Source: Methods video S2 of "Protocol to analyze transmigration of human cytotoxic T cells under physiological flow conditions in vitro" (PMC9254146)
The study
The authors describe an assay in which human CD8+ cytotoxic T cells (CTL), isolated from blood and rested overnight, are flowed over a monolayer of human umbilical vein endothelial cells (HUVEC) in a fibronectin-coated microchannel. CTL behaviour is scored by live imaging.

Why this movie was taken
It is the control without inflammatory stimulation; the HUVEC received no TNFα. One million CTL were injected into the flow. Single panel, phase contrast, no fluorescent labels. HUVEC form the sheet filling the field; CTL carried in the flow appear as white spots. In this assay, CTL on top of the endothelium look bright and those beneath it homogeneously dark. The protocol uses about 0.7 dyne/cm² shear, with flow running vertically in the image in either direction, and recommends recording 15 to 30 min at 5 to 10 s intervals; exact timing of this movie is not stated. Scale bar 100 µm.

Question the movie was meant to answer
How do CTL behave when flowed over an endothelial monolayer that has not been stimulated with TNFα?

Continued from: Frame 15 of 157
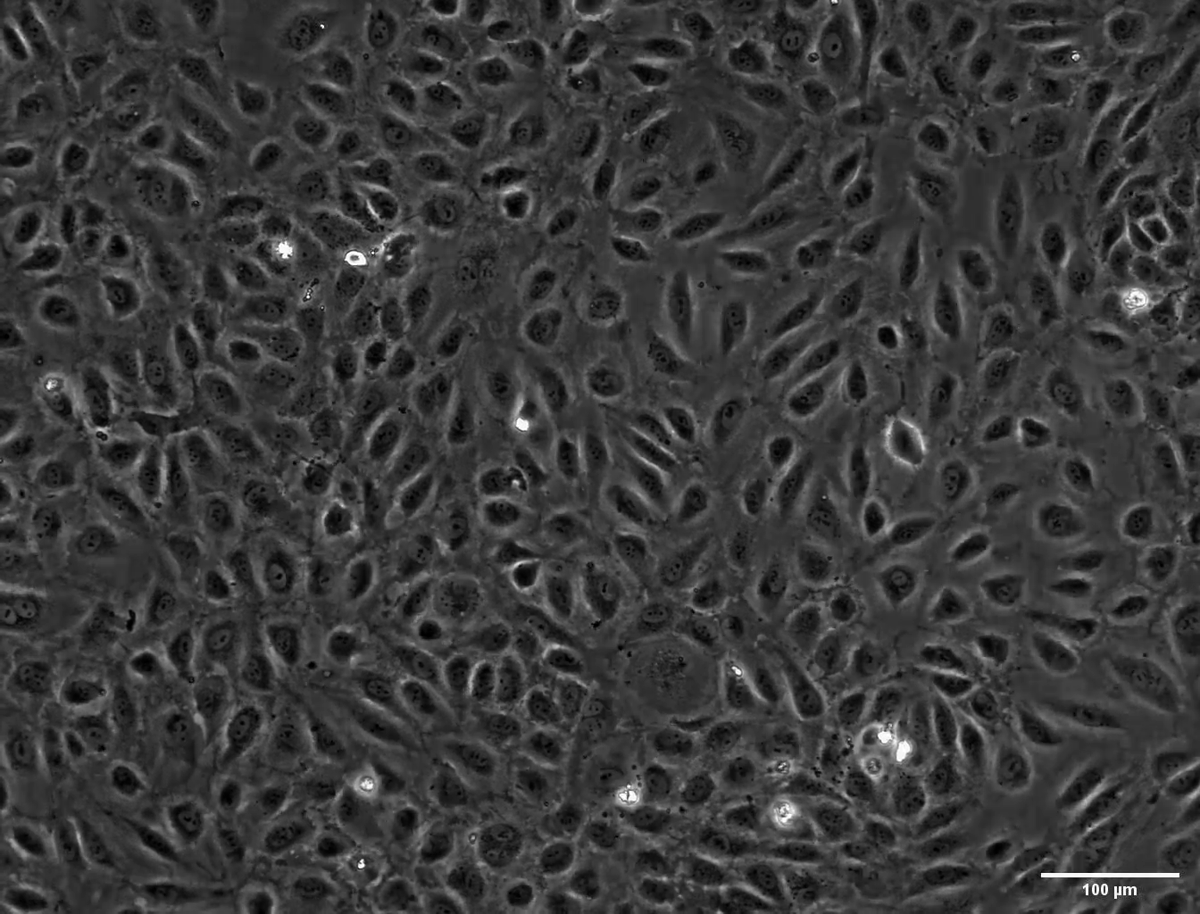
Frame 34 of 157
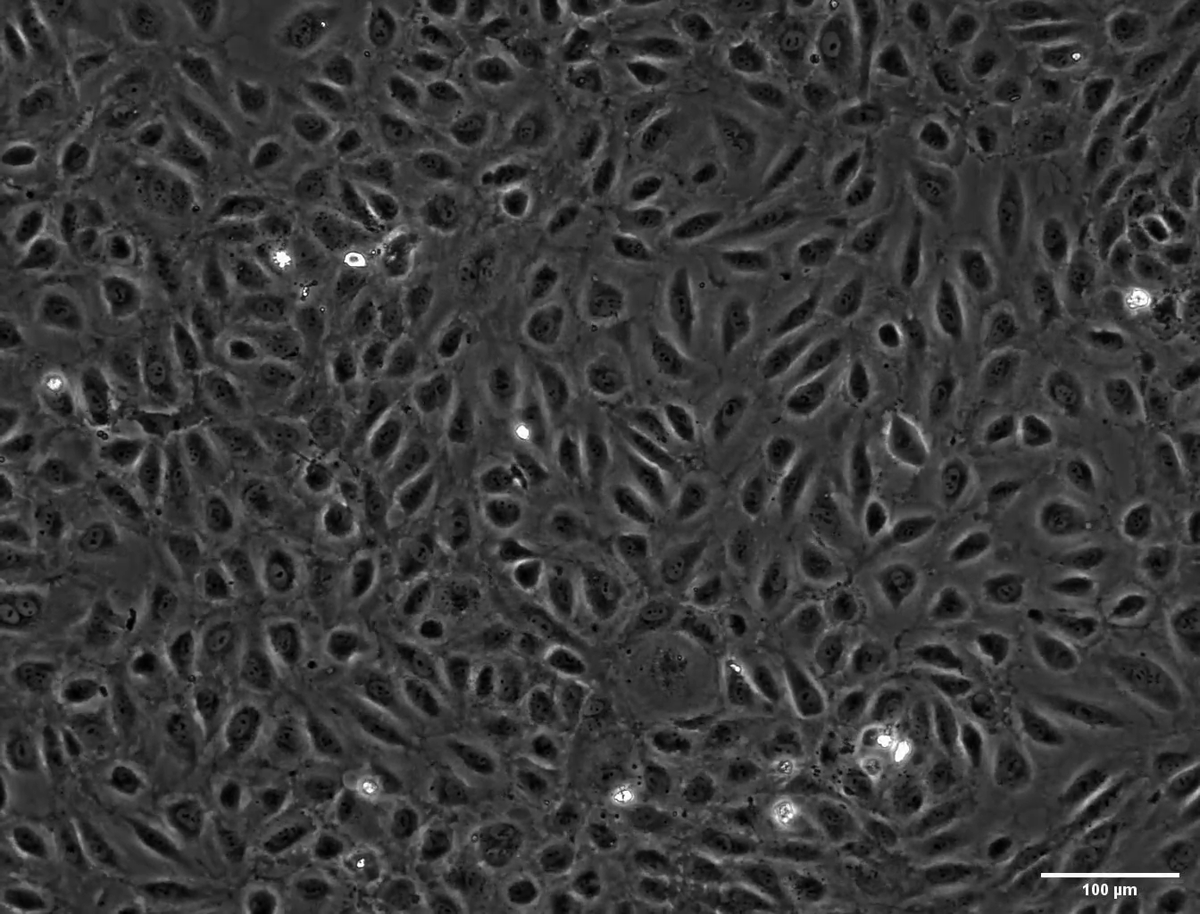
The resting endothelium is now almost alone under the flow. One straggler appears partway through the interval, a compact CTL-sized body over a HUVEC border that is gone in the next image. The supply has therefore nearly but not completely ended, and even a lone CTL moving slowly near the wall is not kept. This still supports the bolus having cleared with no visible lasting arrest.

Two small bright bodies, the central one and the spiky one to its upper left, have each moved about 7 µm along the flow axis, mostly in the second half of the interval. A neighbouring ring-shaped body and the nearby HUVEC barely shift, so field drift cannot explain it. Because the file repeats images, these frames span only eleven recorded intervals; at the recommended 5–10 s, the faster half runs at roughly 5–10 µm per minute, slow for a crawling CTL. Their shared direction and timing favour loosely attached cells or debris dragged by shear, though crawling remains possible. Both remain bright, hence above the layer.

The HUVEC make small local shape changes while the sheet stays closed, and no CTL is identifiable beneath it.

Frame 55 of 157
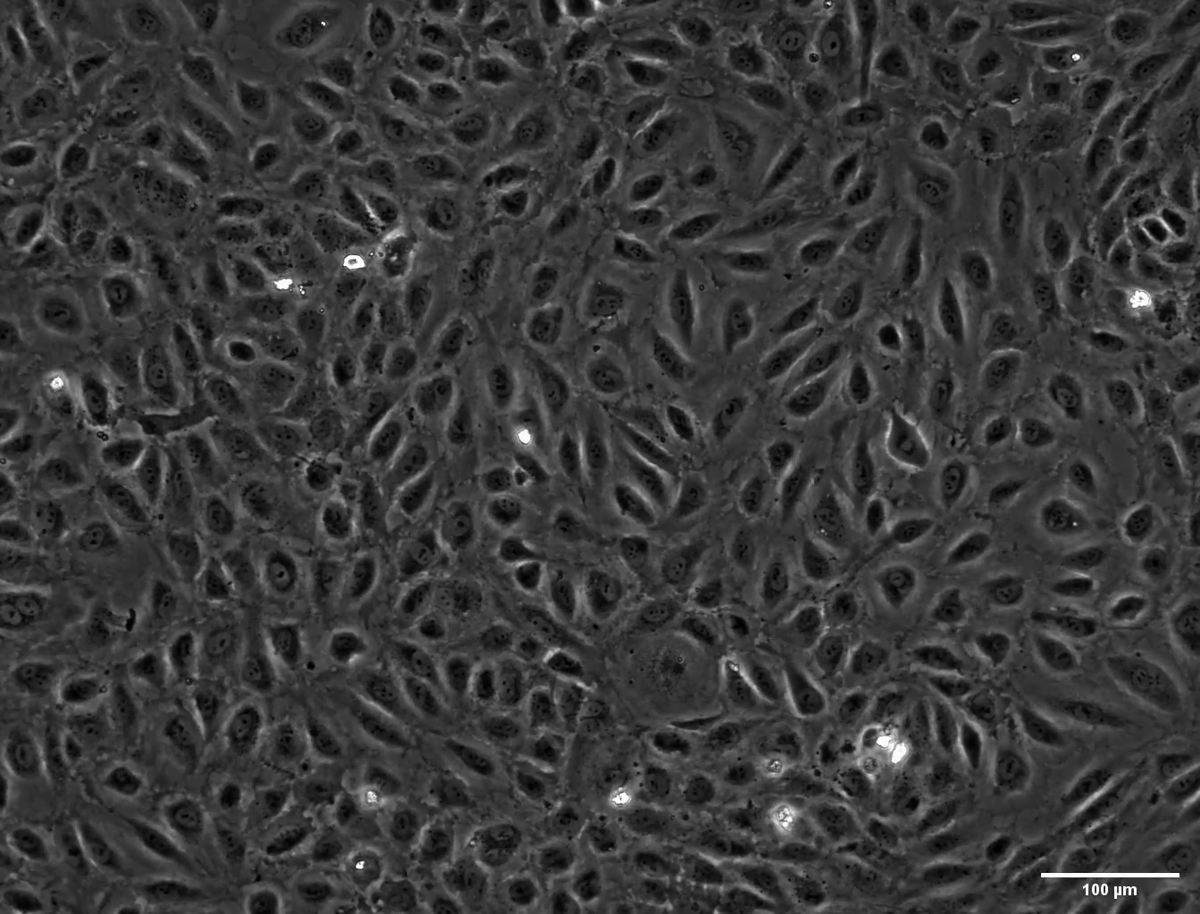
The resting endothelium still attracts no new lasting CTL attachments, and none is seen passing, but one body already on its surface has become much more mobile. The spiky body near the ring-shaped one travels about 17 µm along the flow axis, mostly in the second half, while its outline changes from star-like to compact and elongated across the flow.

The central body advances only about 3 µm, so the two no longer move in step, which weakens my argument that shear drags both. With repeated images discounted, the spiky body reaches roughly 12–25 µm per minute at the recommended interval, within or slightly above the range of crawling T cells. It could therefore be a rare adherent CTL, but debris detaching and tumbling would also fit. It remains bright, hence above the layer.

A dark patch bordered by fanned-out HUVEC, well to the left of the central body, has sharper edges but nearly the same size as at the start. It could be a long-standing small gap or a thin, flat cell, so calling the sheet fully closed was too strong. No CTL is identifiable beneath it.

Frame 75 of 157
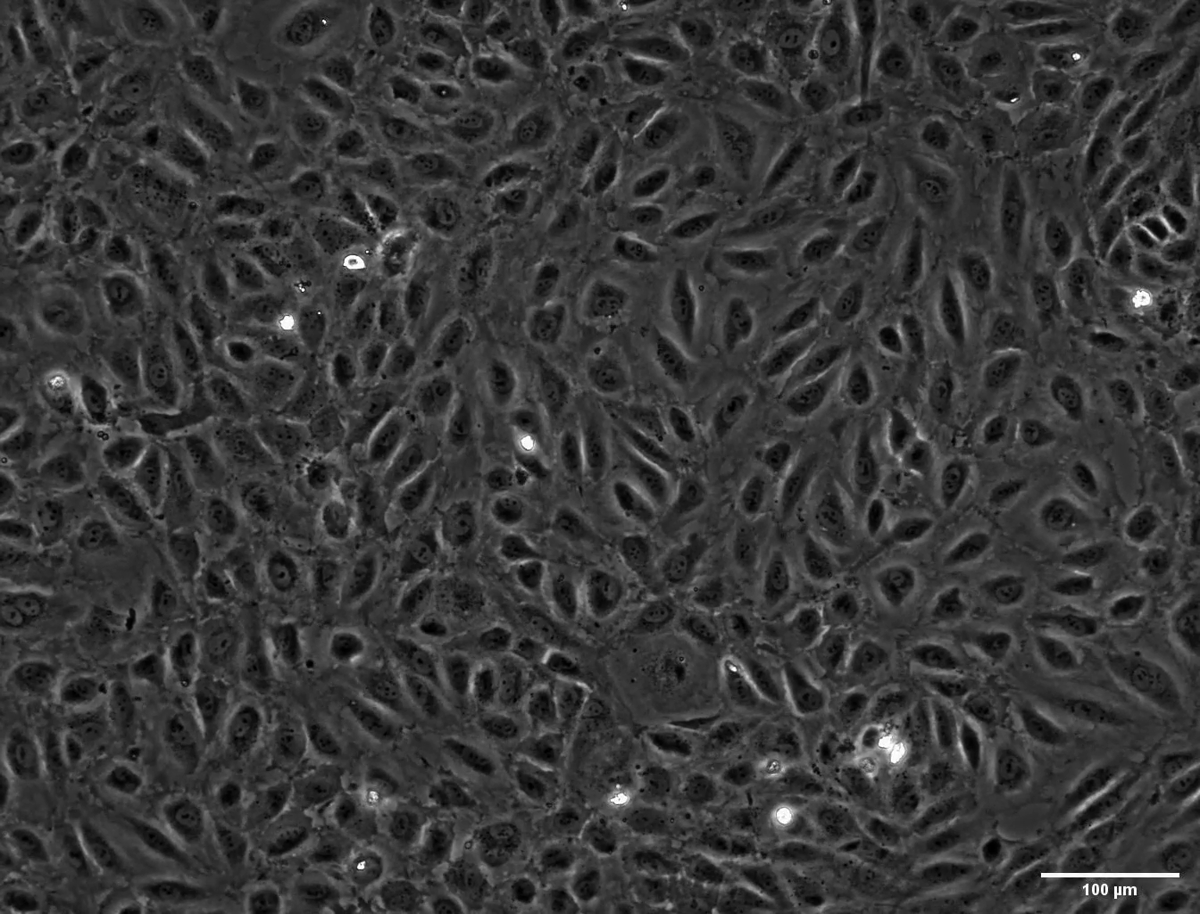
The resting endothelium gains no visible CTL, but one of its own cells is dividing. Right of centre, the small bright-edged HUVEC comes to hold two dark masses, first about 16 and then 19 µm apart, with a paler zone between them and a border that begins to pinch. These are probably separating chromosome sets and an early cleavage furrow.

The spiky body travels a further 27 µm or so along the flow axis in uneven steps with short pauses, leaving the specks beside it behind, as its outline goes from elongated to ruffled, then compact. At the recommended interval, discounting repeated images, this is roughly 14–27 µm per minute, far below free flow, so it is in adhesive contact. That is fast but possible for a crawling T cell. However, at about 13 µm across it is twice as wide as the CTL that streamed past, so a loosely attached dying cell is at least as likely. It stays bright, hence above the layer. The central body advances about 5 µm.

A large granular body low in the sheet condenses into a compact, bright sphere about 14 µm wide, probably a dying HUVEC rounding up. The suspected gap near the left edge is slightly narrower but hardly smaller in area. No CTL is identifiable beneath the endothelium.

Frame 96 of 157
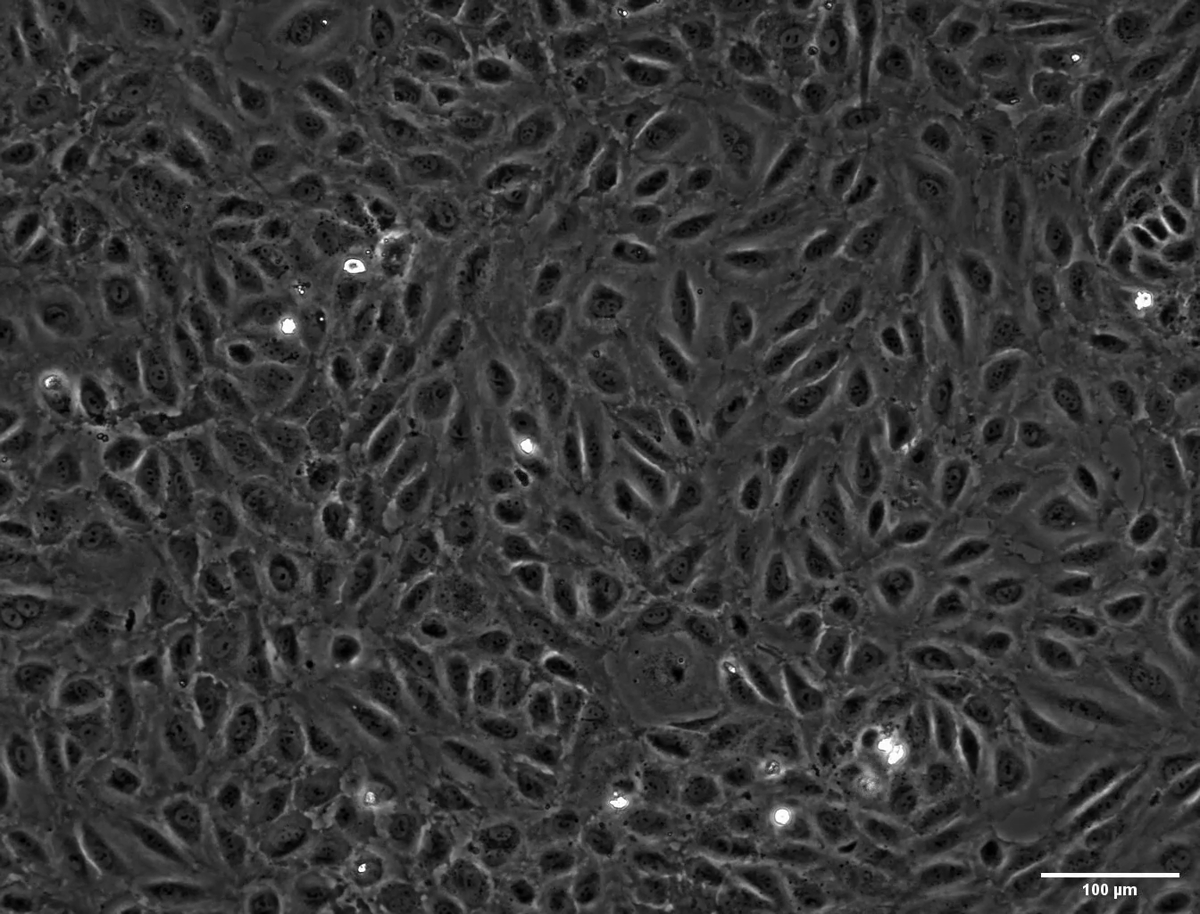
The endothelium is completing a cell division while no new CTL arrests. Right of centre, the bright-edged HUVEC that held two dark masses is cut in two: bright points at either end of its furrow draw together between the masses, which move from about 19 to 22 µm apart. By the current frame only a narrow bright bridge remains, and the outer border dims as the daughters start to flatten. This is probably late cytokinesis, with the refractile spots marking the closing furrow. The sheet is therefore still renewing itself, which helps it stay continuous despite nearby deaths.

The body that had been travelling has nearly stopped. The spiky one, now compact with small bumps, gains only about 2 µm, little more than its surroundings. Crawling T cells pause, so a rare CTL remains possible, but a fragment re-snagging on the endothelium would halt in the same way. It stays bright, hence above the layer, and the central body also scarcely moves.

Beside the large bright cluster, a granular body separates by about 14 µm, nearly all at the end of the interval, probably dying material loosening from its neighbours. The rounded sphere persists, and the suspected gap near the left edge is unchanged. No CTL is identifiable beneath the layer.

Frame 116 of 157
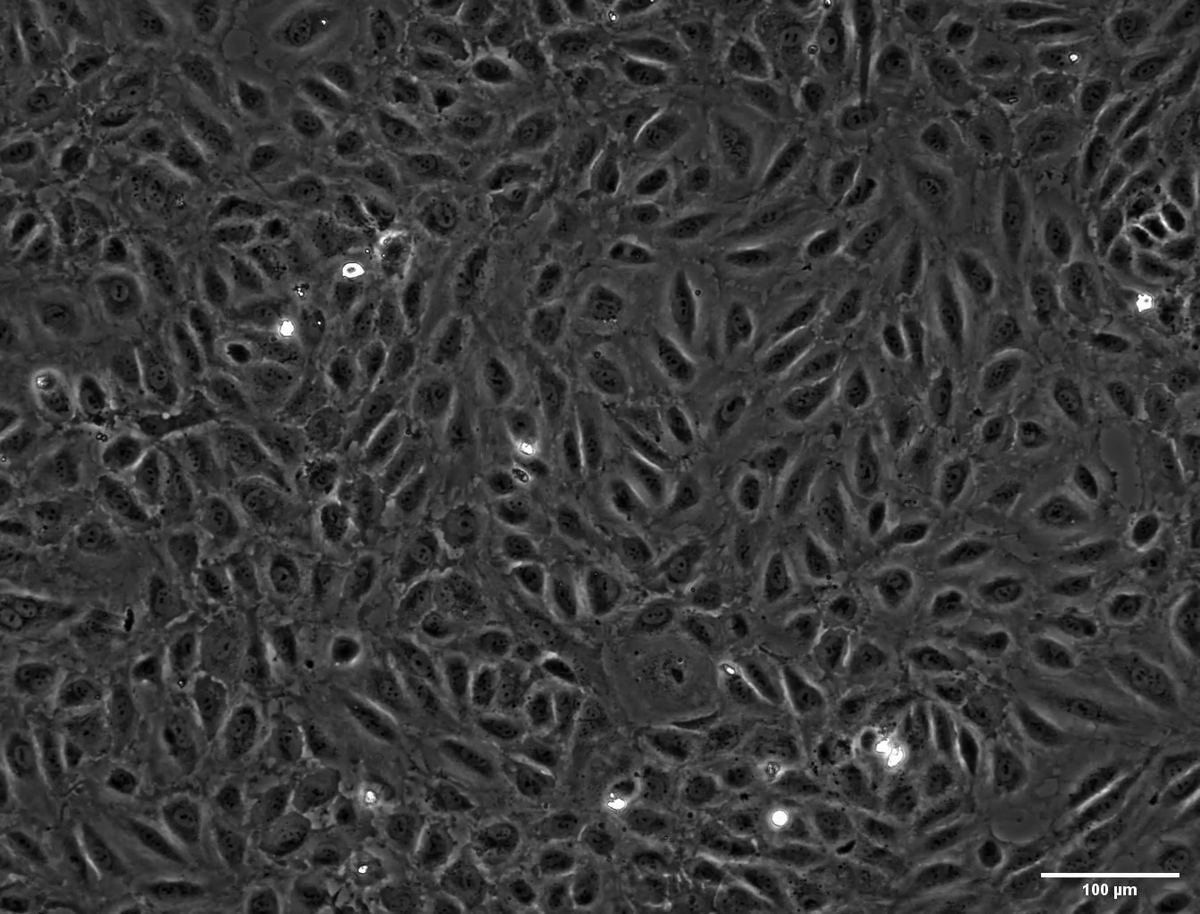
The unstimulated endothelium loses a piece of loosely attached material to the shear, while no CTL newly attaches. The granular body that had begun separating from the large bright cluster travels about 20 µm along the flow axis, then leaps 37 µm within one recorded interval and soon leaves the field. At the recommended 5–10 s that leap is at least 220–450 µm per minute, too fast for T-cell crawling but far slower than free flow. It was therefore probably a dying HUVEC or fragment that tumbled along, catching repeatedly as its last contacts broke.

Its path probably marks downstream, and the spiky body had moved the same way. CD4+ T cells crawl upstream on ICAM-1, and at first on TNFα-activated HUVEC (PMC6527389), so the shared direction further weakens the case for a crawling CTL; that body now stays with its surroundings. Just before the current frame, two faint long streaks show that a few CTL still pass high in the stream, but they leave nothing behind.

The two daughter HUVEC spread and lose their bright edges, sealing the site of division. The central body's uniform glare begins to break up. A small dark body beside it keeps switching between smooth-dark and granular without moving, so no lasting change can be read. No transmigrated CTL is identifiable.

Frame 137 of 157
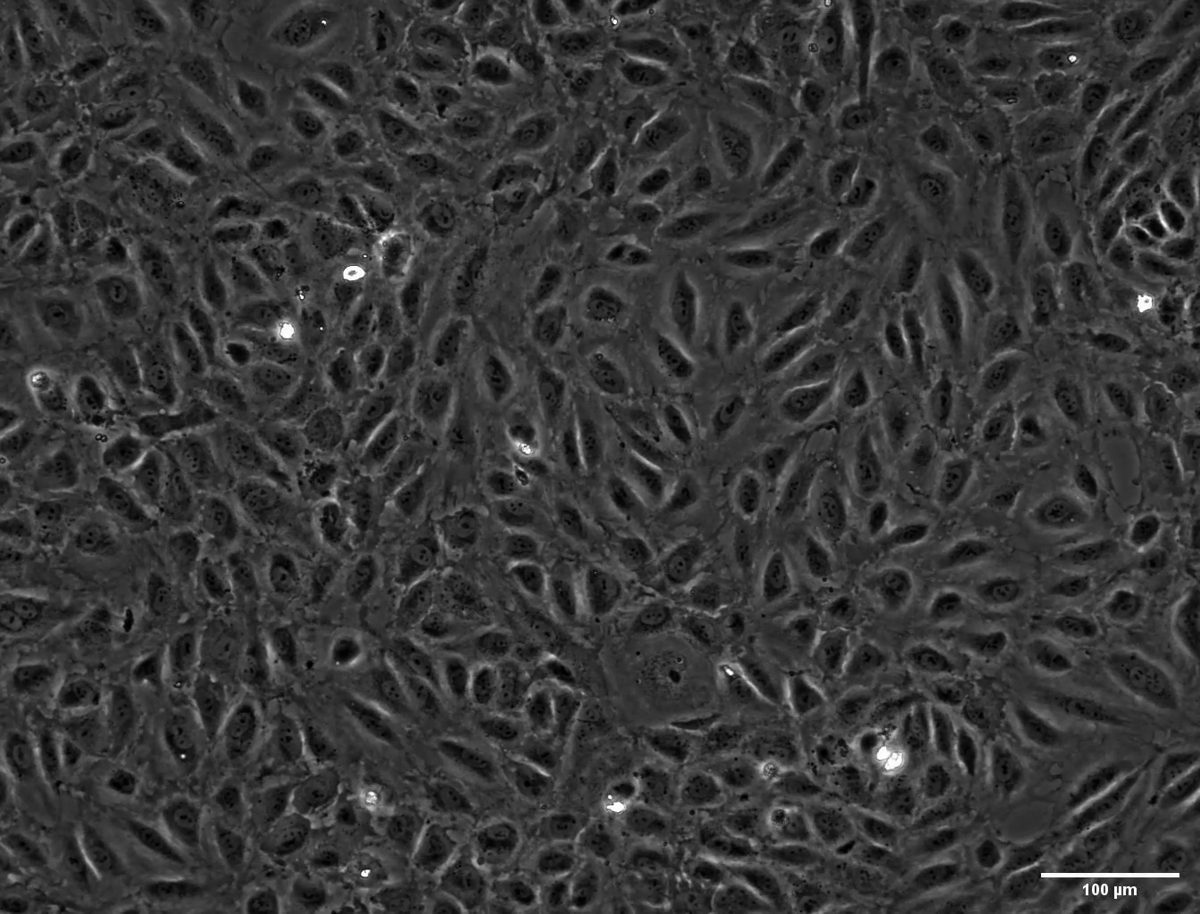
The unstimulated endothelium still gains no visible CTL, and the main event is the sudden collapse of one of its own dying cells. The sphere that had condensed from a large granular body stays bright, smooth and about 14 µm wide for most of the interval. From one recorded image to the next it becomes a lobed, granular body with a bright rim, and one image later it is a dim, grainy remnant in the same place.

At the recommended interval, this takes about 10–20 s, probably too fast for a rounded cell to flatten by crawling. The membrane probably ruptured and released cytoplasm, removing the refractive mass that made it bright, though the flow could instead have torn off its upper part. Two spread daughter cells do not appear, which argues against mitotic rounding. The change from bright to dark is not transmigration either, since the remnant is granular rather than homogeneous and comes from a pre-existing body.

The central body meanwhile loses roughly 40% of its bright area and breaks into small bright lobes beside a darkening HUVEC profile. Slow breakdown fits this better than a CTL passing under the layer, because it stays in place and never becomes a homogeneous dark cell. The spiky body only moves with its surroundings, and no transmigrated CTL is identifiable.

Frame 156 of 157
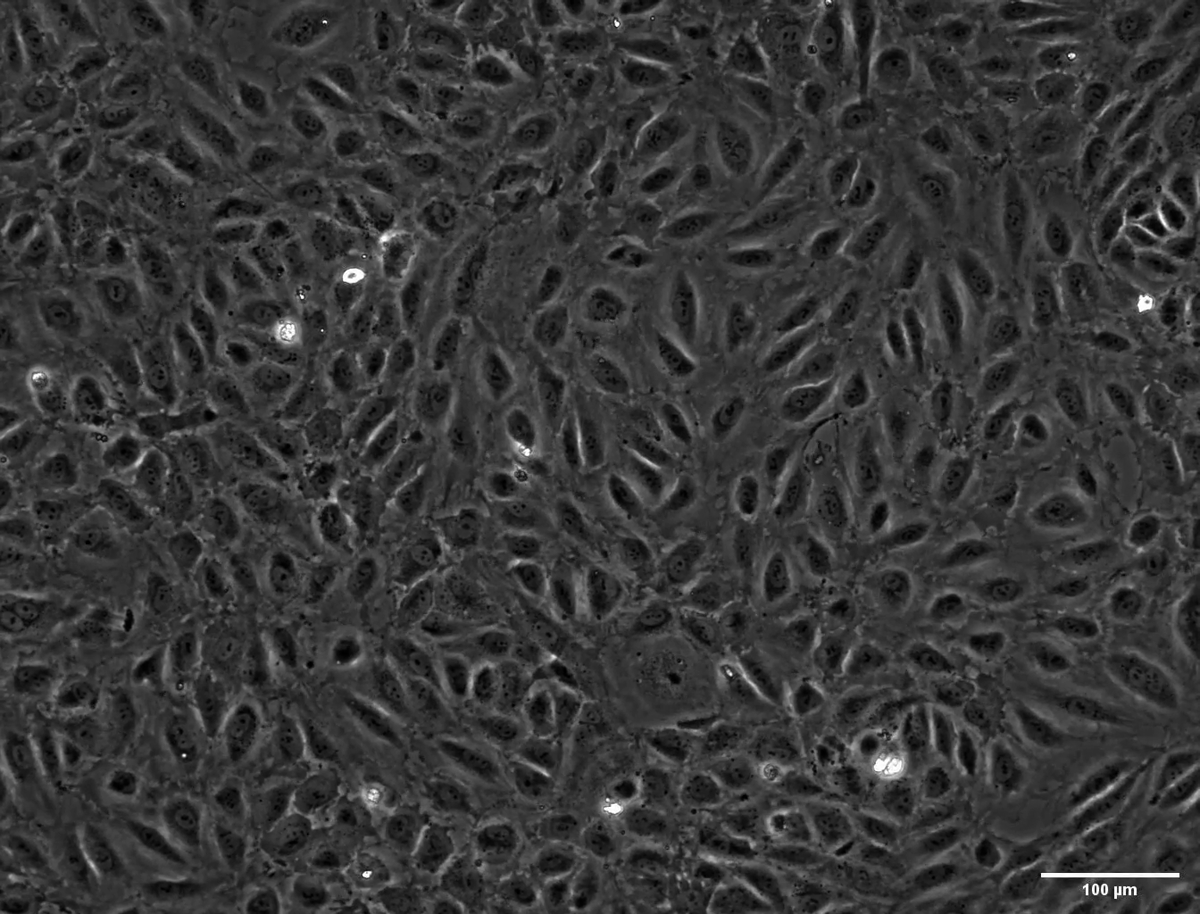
The unstimulated endothelium ends the movie with no visible CTL newly attached and none identifiable beneath it; the last activity is again among its own cells and the bodies already attached. The spiky body stays compact until the last few images, then becomes broader, dimmer and lobed by the current frame without moving on. This resembles the other sphere just before it collapsed, so it is probably blebbing or swelling as it dies. That further weakens active crawling, though a dying CTL remains possible.

Right of centre, a thin dark strand at a HUVEC border gains a small loop early on. The loop persists but keeps changing shape, so it may be a loosened membrane edge moving in the flow. Near the top, one HUVEC develops a fringe of fine projections, probably ruffles or retraction fibres. Both are local edge changes in an otherwise continuous sheet, in which the two daughters of the recent division lie flat with nuclei now about 32 µm apart.

The CTL supplied here thus found too little grip for lasting arrest, although the sampling cannot exclude brief tethers and the movie does not show which ligand was missing.

